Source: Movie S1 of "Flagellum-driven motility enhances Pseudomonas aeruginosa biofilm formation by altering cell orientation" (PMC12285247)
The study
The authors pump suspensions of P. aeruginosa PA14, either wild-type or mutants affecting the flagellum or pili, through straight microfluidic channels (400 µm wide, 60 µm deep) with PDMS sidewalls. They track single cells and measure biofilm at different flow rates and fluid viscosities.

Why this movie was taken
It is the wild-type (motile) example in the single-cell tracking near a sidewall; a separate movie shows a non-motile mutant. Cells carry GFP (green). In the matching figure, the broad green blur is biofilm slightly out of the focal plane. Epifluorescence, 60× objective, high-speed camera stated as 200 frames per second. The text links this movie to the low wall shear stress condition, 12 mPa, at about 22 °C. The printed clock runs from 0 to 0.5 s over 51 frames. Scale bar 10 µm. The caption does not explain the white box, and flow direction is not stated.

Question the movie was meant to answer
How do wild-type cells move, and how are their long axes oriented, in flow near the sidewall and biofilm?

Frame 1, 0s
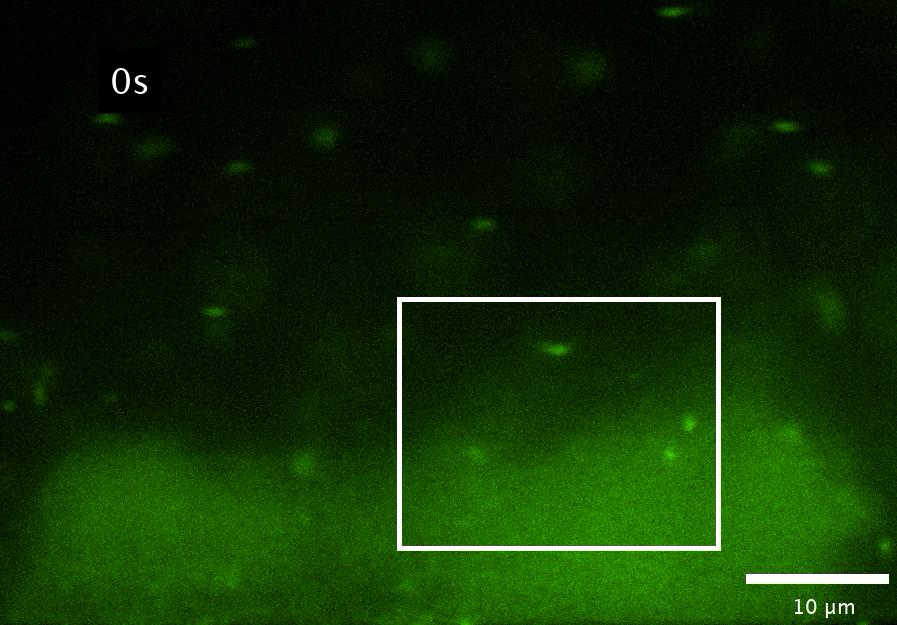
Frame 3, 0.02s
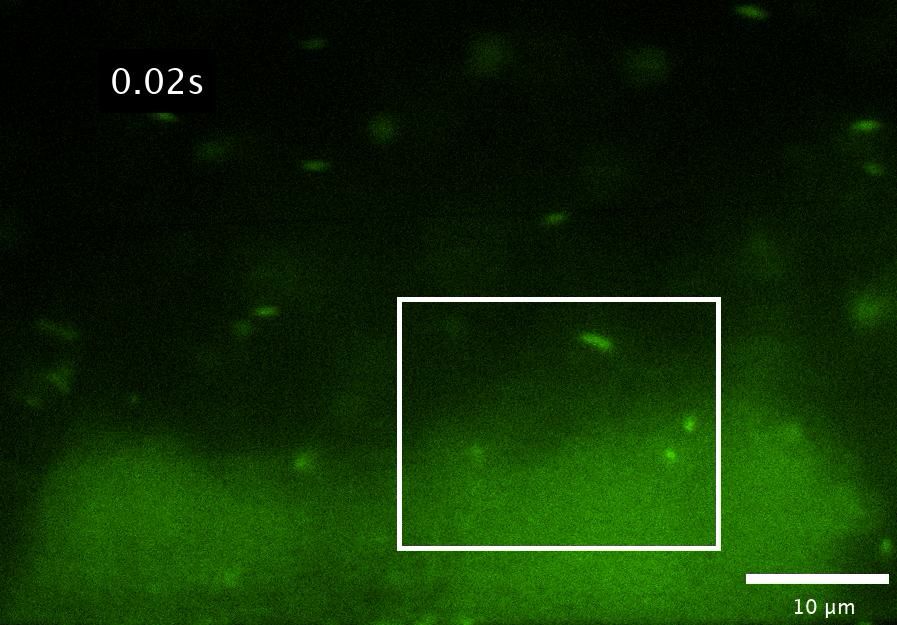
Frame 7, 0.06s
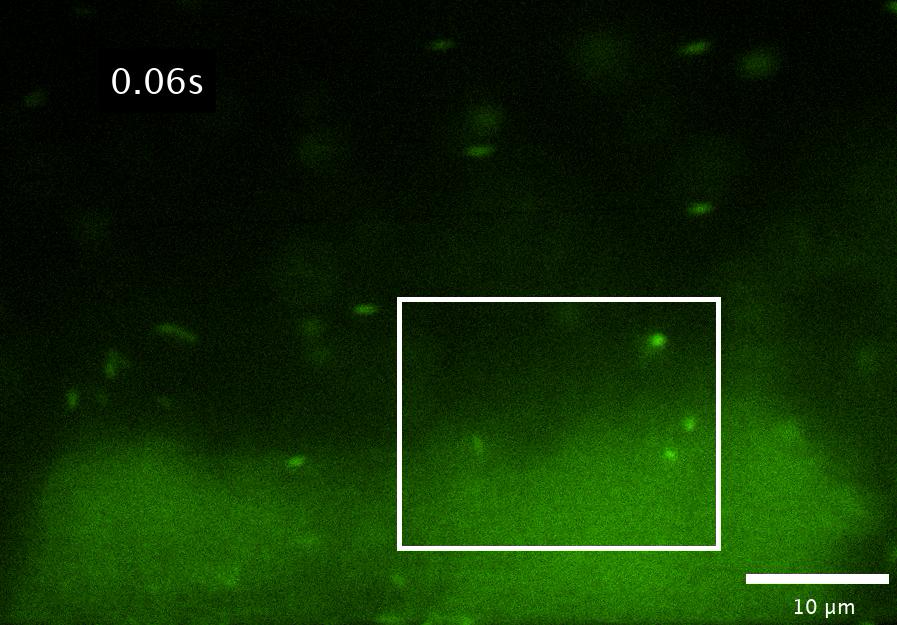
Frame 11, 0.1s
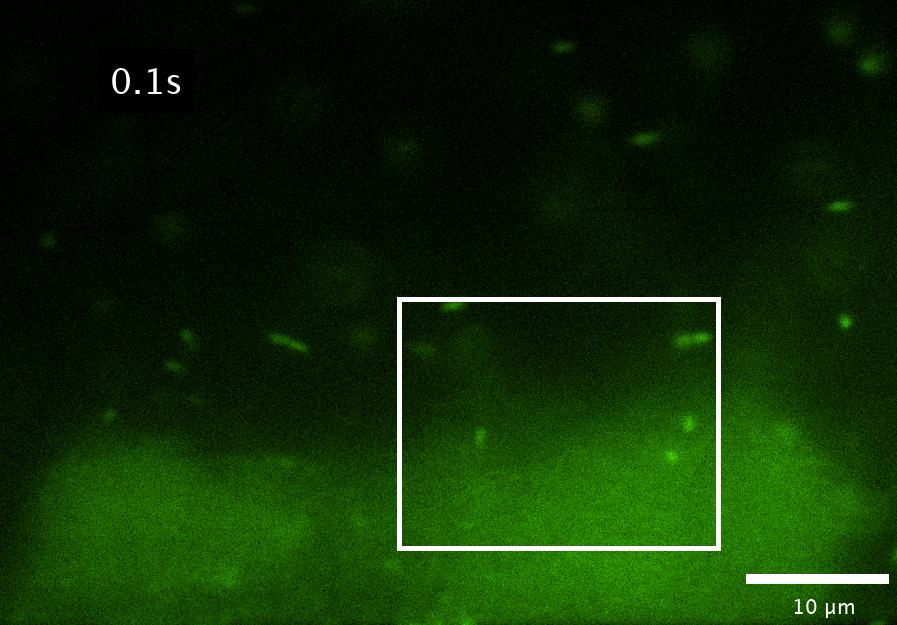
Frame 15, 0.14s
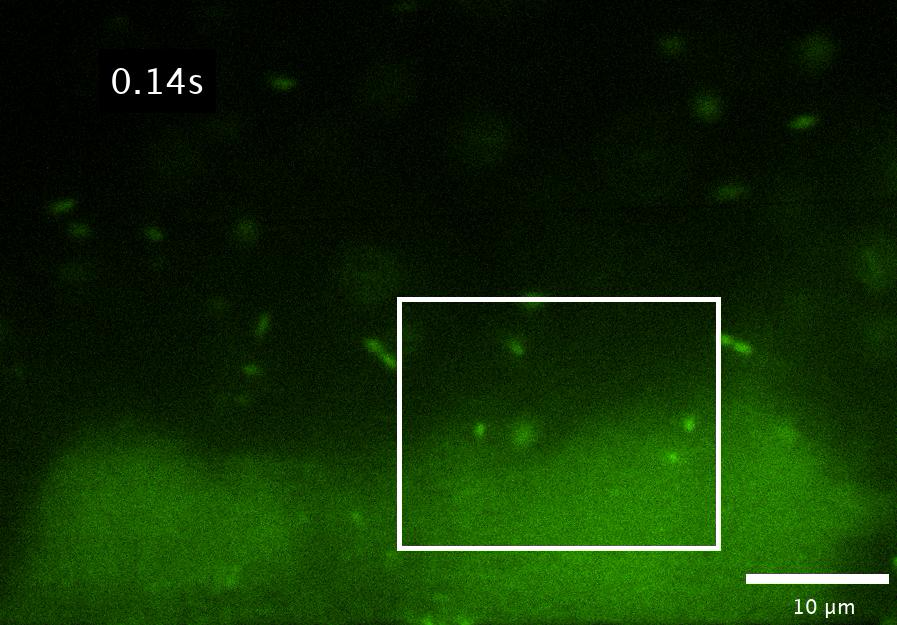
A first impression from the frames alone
A swimmer's drift follows its orientation, as if it turned round from downstream to upstream heading. Seen: wall distance changes little while drift, estimated by eye, goes from about 140 µm/s (wall-parallel, 0–0.02 s) to about 105 (end-on, 0.04–0.06 s), then 60–85 (wall-parallel again), then about 45 (still mostly wall-parallel, 0.14–0.23 s). Drift recovers to about 80 µm/s once the rod swings upright (0.25–0.31 s). Inference: a thrust of about 40 µm/s that adds to drift, points into the depth, opposes drift, then points across it would give this order. The late recovery on turning upright is new relative to the notes and favours a turn-around through the depth over a simple slow layer. It could be a way for a swimmer to stay longer over the biofilm. Flow changing along the mound, or a depth change, remains an alternative.

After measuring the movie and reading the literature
Tumbling bacterium slows, then speeds up again
One bacterium carried past a biofilm flips end over end through the depth of the image, slows to about a third of its speed and later recovers, but the movie cannot tell whether it swam against the flow or changed height in a steep flow near the glass.

The decisive tests are missing: the movie records neither height, nor local flow over the mound, nor which pole carries the flagellum. What follows concerns one cell.

Seen: a two-lobed bacterium is carried left to right past a biofilm mound, its sidewall distance almost unchanged. Drift is 139 µm/s at first, 100 when end-on, 61 just after, 41 when again along the flow, and 93 once upright. The reader's description is right. Enlarged frames show more: the sharp pole moves from left to right while the blurred pole swings continuously round, so the body half-turned through the depth (1 of 1).

Untested: the cause. A flow of 94 µm/s plus 49 µm/s of thrust along the body explains 78% of the drift variance, and the strain swims at a similar speed (Fig. 4c). But heading signs were chosen after inspection, and a curve in position fits as well. Upright, the cell should cross the flow at about 45 µm/s; it crosses at under 10. Neighbours drift wallward at 20-30 µm/s there, so part may be masked. End-on, it should travel 2-3 µm in depth, yet one pole stays sharp.

The alternative is depth. An ideal-duct calculation places this drift about 2 µm above the glass, with shear near 50 /s in depth against 4.7 measured laterally. A 1-2 µm shift would be enough. The late recovery does coincide with blur, and three of five neighbours on the lee side slow strongly as focus changes. One flagellum-less cell also flips end-on, so the flip itself needs no motility. Evidence against is equally plain: that cell sped up slightly, from 87 to about 105 µm/s; blur and drift are not generally linked, with 8 positive and 11 negative of 29 wild-type tracks; and the early slowing happens in good focus.

I therefore lean only slightly to depth shear without a swimming contribution (45%), with thrust alone (25%) and a mixture (25%) both open. The flip and drift sequence are real; reversal of swimming heading is unproven.

The source paper reports reorientation and plots in-plane angles, but the figures and text examined show no depth flip or drift against heading. Shear that turns swimmers and so alters drift is known in E. coli, and shear steering of P. aeruginosa past curved surfaces too. At most one new example remains. Tracer beads over the same mound, 3D tracking and a labelled flagellum would decide it.

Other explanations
Rival 1, thrust plus turn-around as the main cause (about 25%).
For: drift = 94 + 49 x heading cosine explains 78% of variance. A neighbour in the same lane runs at about 100 µm/s through x 550-730, matching the fitted flow. 49 µm/s is near the plotted swimming speed of about 58 (Fig. 4c). Lee neighbours at comparable x drift wallward at about 20-30 µm/s while this cell stays level, the sign that upward thrust would give. The only flagellum-less flip found lacks the slowing.
Against: heading signs were assigned after seeing the images, and a curve in x alone fits as well (R2 0.85). Upright in frames 26-32, thrust predicts about 45 µm/s across the flow; measured -8 to +8, and the regression on heading has slope 3, R2 0.01. Near end-on, thrust predicts 2-3 µm of depth travel, yet one pole stays sharp in frames 4-10. Unknown vertical and cross flow could mask both.

Rival 2, thrust and depth/mound flow in comparable parts (about 25%).
For: partial success of each model; angle jitter of 18.9 deg rms in this cell versus 4.0 and 8.4 in two non-motile cells, possibly flagellar wobble.
Against: other wild-type cells range from 5.4 to 29.1 (8 tracks) and few cells were usable, so the jitter is not diagnostic.

Rival 3, mound flow along x alone (about 5%).
For: the x curve.
Against: a neighbour in the same lane keeps 76-117 µm/s at x 740-790, where this cell runs at 30-76 and mostly below 50, though at another focus.

Tracking or splicing artefact: under 1%.

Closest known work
Nearest opened: PMC7351478 (passages read). E. coli in bulk Poiseuille flow: Jeffery rotation translates into swimming direction, so drift departs from the flow by up to about the swimming speed (active Jeffery orbits). Same principle; species, lack of biofilm and explicit bead calibration differ.

PMC7275075 (passages read): P. aeruginosa and E. coli past pillars and corrugated walls; shear turns swimmers and upstream-facing cells can reach leeward surfaces. Same species and similar geometry; the passages read show no single-cell depth flip with stepwise drift.

PMC6668461 (passages read): E. coli near surfaces with 3D tracking and labelled flagella, the controls absent here.

PMC3909247 and PMC7820011 (abstracts only): 3D swimming of P. aeruginosa, not opened.

Left as new: at most one P. aeruginosa example of a depth half-turn with a time-resolved drift sequence over a biofilm mound.

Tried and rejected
Unsigned orientation as cause: R2 0.34; width alone: R2 0.28.
General link of blur and drift: absent in wild type (8 up, 11 down of 29), 2 up and 1 down of 6 in flagellum-less, 4 up and 0 down of 8 in Movie S3.
Automatic search for end-on passages: 0 in all three movies, but it missed the passages visible by eye, so it counts for nothing.
Cross-flow motion of upright wild-type cells: median 5 µm/s against 7 for aligned cells, only 14 windows, several from this cell.
Turning does not always change drift: a wild-type cell at y about 94 rotates through about 90 deg in-plane at a steady 210-223 µm/s.
Positive control: a boxed cell in Movie S3 moves against the flow at about 10-32 µm/s and wallward at 11-38, so swimming is detectable.
A flagellum-less cell slowing from 64 to 41 µm/s at constant y while fading was the main non-motile support for depth; another flagellum-less cell varies 78-96-78 with little change in width, and width does not track drift in the fading cell (rho 0.0), so this support is weak.

